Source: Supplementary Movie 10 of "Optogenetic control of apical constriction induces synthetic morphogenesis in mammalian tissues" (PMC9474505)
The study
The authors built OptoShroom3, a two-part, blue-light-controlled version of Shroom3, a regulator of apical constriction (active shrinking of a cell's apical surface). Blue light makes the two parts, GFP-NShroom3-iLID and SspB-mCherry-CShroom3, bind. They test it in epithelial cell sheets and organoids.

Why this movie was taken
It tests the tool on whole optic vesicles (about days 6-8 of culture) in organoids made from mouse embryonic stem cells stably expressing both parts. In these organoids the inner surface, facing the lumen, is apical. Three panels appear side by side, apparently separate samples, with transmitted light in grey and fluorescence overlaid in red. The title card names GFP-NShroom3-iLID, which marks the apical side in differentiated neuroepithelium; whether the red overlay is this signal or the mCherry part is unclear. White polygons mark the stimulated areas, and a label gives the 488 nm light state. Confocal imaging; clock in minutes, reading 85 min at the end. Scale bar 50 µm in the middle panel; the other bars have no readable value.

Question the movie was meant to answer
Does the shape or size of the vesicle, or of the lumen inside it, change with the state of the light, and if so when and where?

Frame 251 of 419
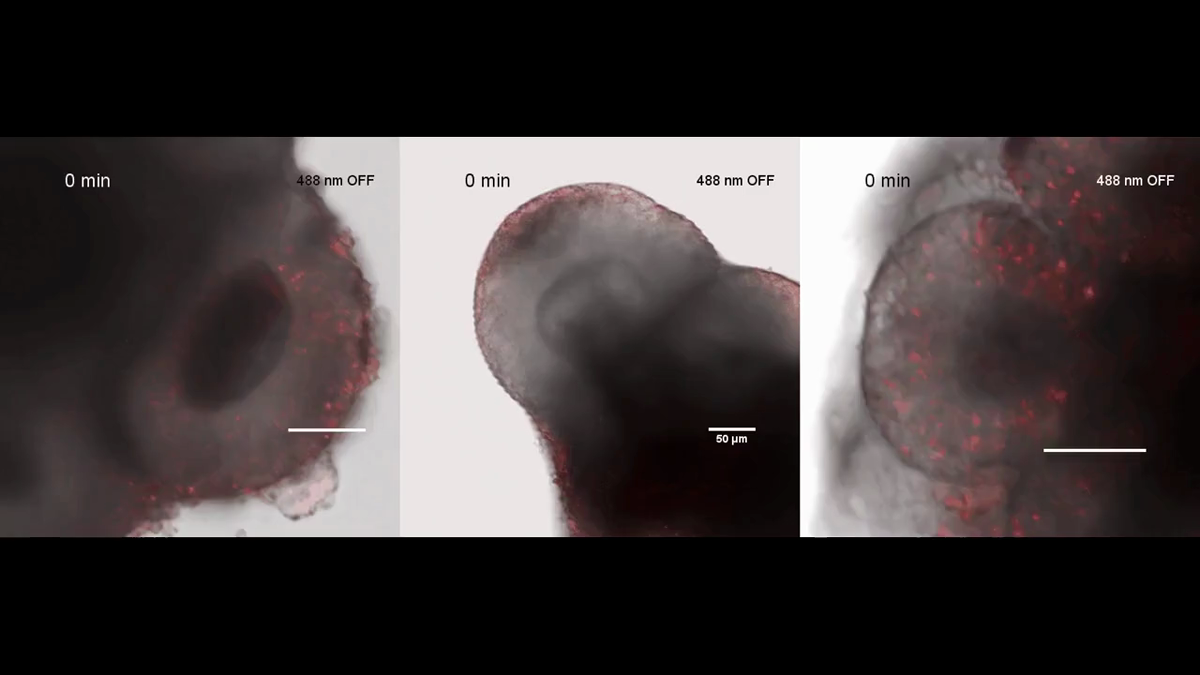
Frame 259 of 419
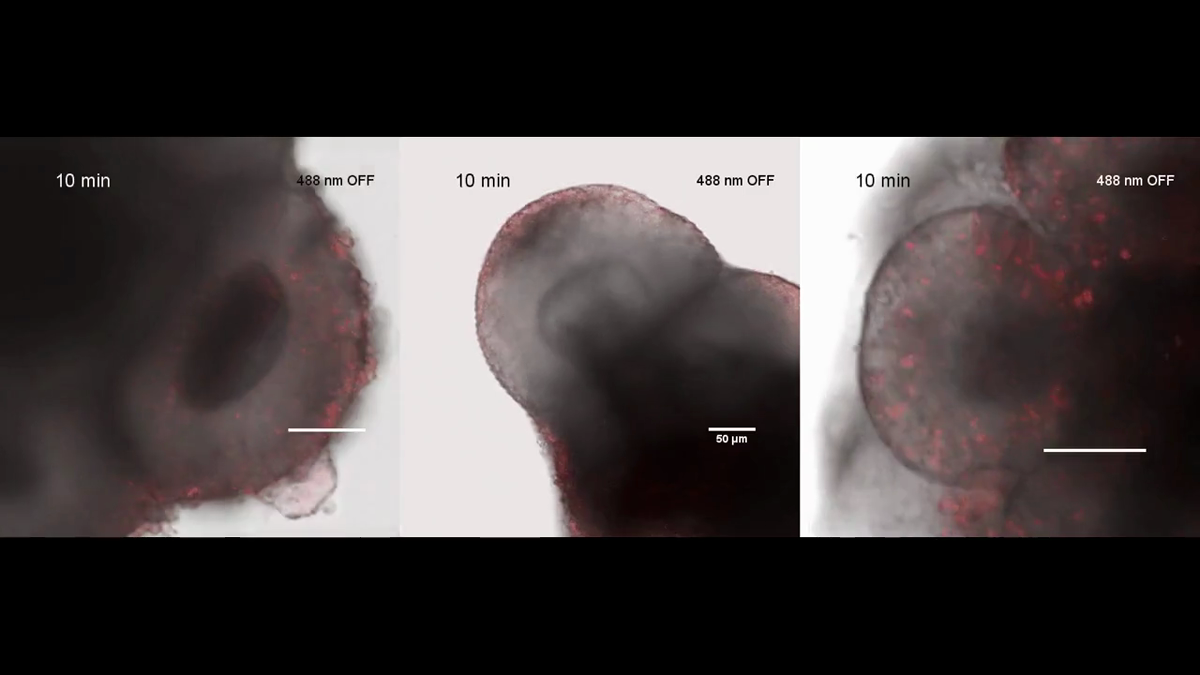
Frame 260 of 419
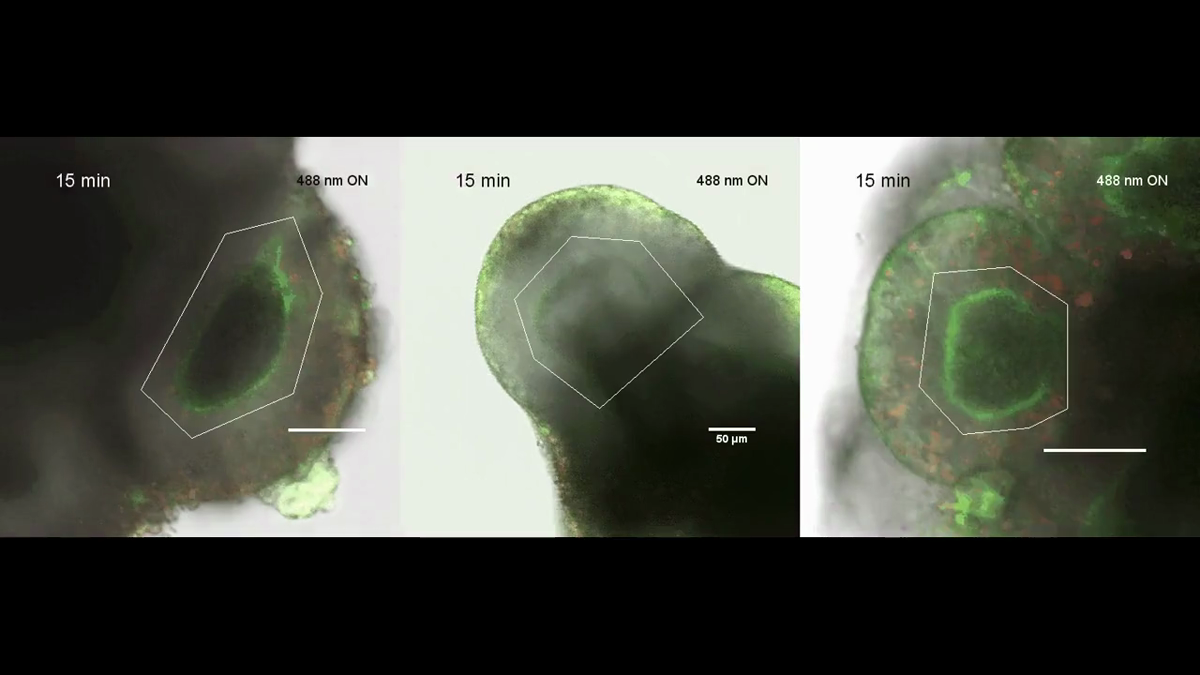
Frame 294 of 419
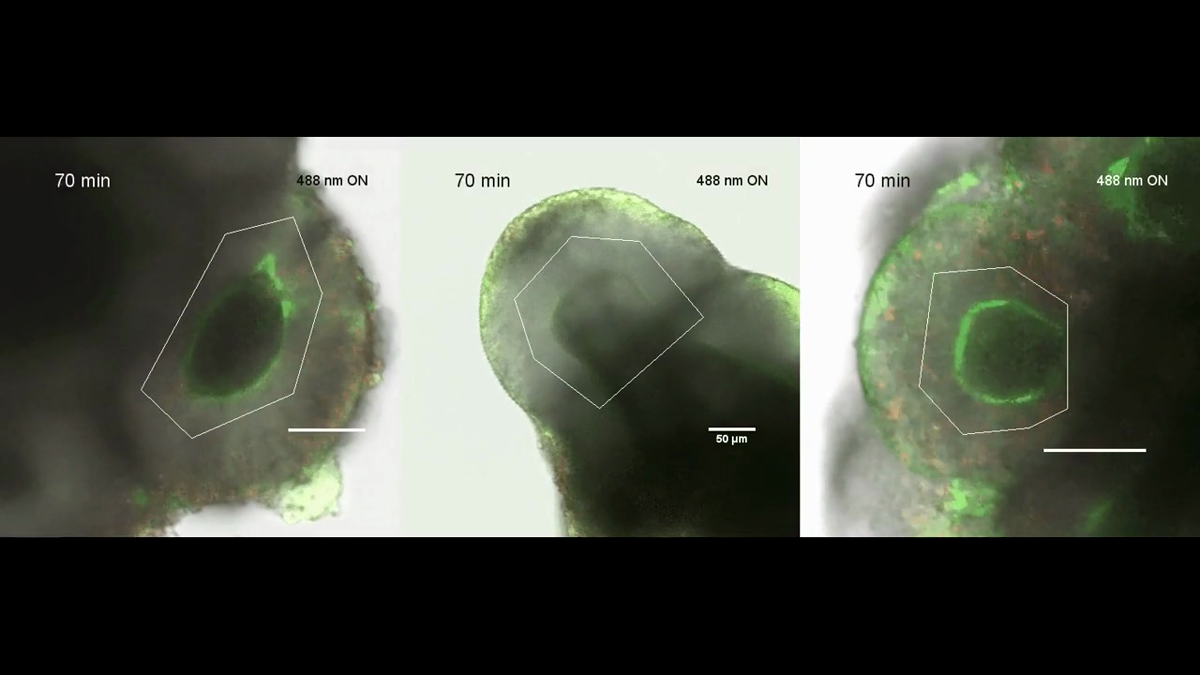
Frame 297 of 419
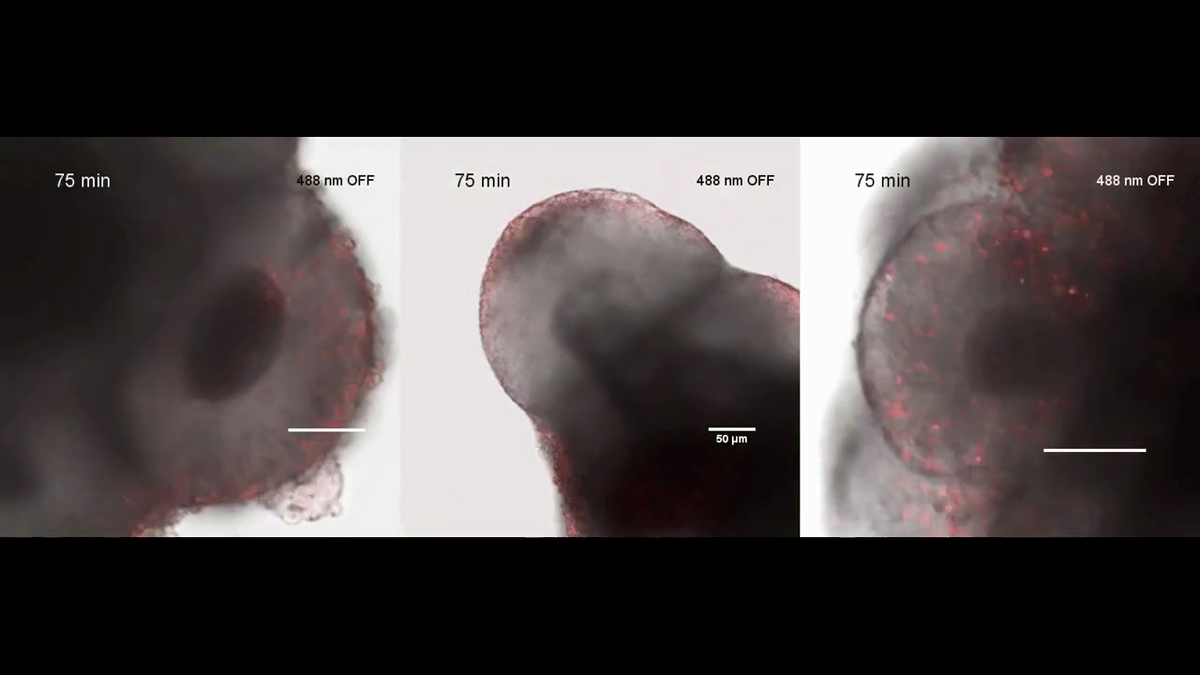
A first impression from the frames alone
A large implied lumen volume loss inside a nearly fixed outer contour. In the frames, the GFP-NShroom3-iLID lining of the third vesicle closes in from both ends and from the free side, its height falling by about 15-20%, while the free-side wall thickens by slightly more than a tenth and the basal contour hardly moves. If shrinkage were equal in all directions, simple geometry gives a volume loss of about 40-50% within an hour. Fluid is nearly incompressible, so it would have to leak between cells, be absorbed, or move into a connected or unseen part of the lumen. Apical tension might thus drive lumen drainage, but none of these routes is visible.

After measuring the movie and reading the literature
Light-shrunken organoid lumens: volume loss is unproven
When light makes the cells lining a mouse eye-vesicle organoid contract at their inner face, the cavity outline shrank in one optical plane in both vesicles that could be measured (of three shown), but no volume or fluid was measured, so a 40-50% fluid loss is not shown.

Two tests the volume claim needs, 3D volume and a trapped tracer, cannot be run on this single-plane movie. What follows is about outlines only.

Lumen shrinkage is seen in 2 of 2 measurable vesicles; the second panel's lining is too faint. In the third vesicle the green apical lining closes in from top, bottom and free side during blue light. Its height falls by 18-20%, fastest in the first 10-15 minutes, and the free-side wall thickens by about 11-13% while its left basal rim moves only a few pixels. In the first vesicle the long axis falls by 12% and the short axis hardly changes. Its outer rim is not fixed: parts move 6-7 px outwards. So the fixed contour holds in 1 of 2.

Some measurements weaken the case. Both lumens drifted before the light, and in transmitted light the third vesicle's before/after change ranges from 1 to 15% depending on how the edge is defined. A focal contribution is likely. It does not explain the paper's difference between 27 stimulated and 17 unstimulated vesicles, though observers were not blinded.

The paper already reports the shrinkage and explains it by cells growing taller. It does not, in what I read, discuss lumen fluid.

A 40-50% volume loss assumes equal shrinkage in all directions, which the first vesicle contradicts. Areas give roughly 21-30% for the third vesicle and 10-15% for the first, depending on an unseen axis. Out-of-plane lengthening of 27% and 11% would conserve volume. The outer contour cannot decide: in a sphere model, losing 40% of the lumen changes the outer radius by under 1% (calculation).

After light off, the first lumen re-lengthens by 5-6 px within 10 minutes in 42-44 of 45 measurement placements, while narrowing in all 45. This is one vesicle; the third does not recover. Rapid release of the optogenetic pair in darkness makes fast relaxation plausible. Lengthening with narrowing fits a shape change at least as well as refilling.

If fluid leaves, a connected cavity is the simplest destination, because the authors draw the vesicles as joined; this is inference. Smaller lumens with taller cells are already attributed to higher apical contractility in ZO-1/2 knockout cysts, and leak is part of lumen theory. Movies 9 and 11 cannot test it. The result is a published shape change with an untested volume inference attached.

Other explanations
1. Volume conserved by out-of-plane lengthening, about 0.25. Needs about 27% (third) and 11% (first) lengthening (areas 0.79, 0.90). For: first vesicle shrinks along one measured axis only and, in darkness, lengthens while narrowing in 45 of 45 placements. Against: constriction around the third axis is also expected if the whole lining was lit (inference).

2. Leak between cells or absorption (true drainage), about 0.2. For: physically possible; lumen theory includes leak terms; third vesicle did not recover. Against: no tracer, no visible leak; partial re-lengthening of the first.

3. Focal or optical-section change as the main cause, about 0.15; a contribution is likely. For: single plane; pre-light drift of both lumens, first vesicle's rim moving 6-7 px, and third-vesicle height cut-off-dependent in transmitted light; puncta correlate at 0.65 across the light period vs 0.84-0.91 for adjacent time points. Against: sharpness stable within each light state and a smooth GFP time course; the paper's unstimulated group differs at p = 7.91e-07, although investigators were not blinded.

4. Equal shrinkage and 40-50% loss, under 0.1. Height alone would give 45-49% in the third; area to the power 1.5 gives about 30%, unseen axis fixed about 21%; first vesicle 10-15%.

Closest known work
PMC9474505 (opened): nearest. Same lumen shrinkage, wall thickening and near-fixed contour in Fig. 5e. Left as new: only the untested fluid question, and possible partial re-lengthening after light in 1 of 2 vesicles.
PMC12238380 (opened, passages): ZO-1/2 knockout MDCK cysts, smaller lumens and elongated cells attributed to increased apical contractility. Same link; chronic, genetic, other tissue.
PMC13571819 (opened, passages): review with lumen water-flux and junctional-leak terms. Same physics; no optic vesicle light experiment in the passages read.
PMC12807866 (opened, passages): permeability lowers lumen pressure in pancreatic organoids, with dextran. Same route, different trigger.
PMC11999871 (opened, passages): lumen volume and apical actomyosin in intestinal crypts; volume change there is described as osmotic.

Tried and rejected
First-lumen transmitted-light tracing during light-on locked onto the drawn polygon (area jumped to 16,175 px2), so GFP peaks were used. Threshold area merged with the dark organoid body at several cut-offs. Phase correlation returned near-zero shifts that were unreliable; patch matching replaced it and showed the first vesicle's rim moving 6-7 px. The third vesicle's top-rim patch matched poorly (0.71-0.76) and is not used. Background area follows brightness and is not read as volume. GFP and transmitted edges are not interchangeable, so before/after comparisons use transmitted light only. Only ratios are used because outer-panel scales are unreadable.

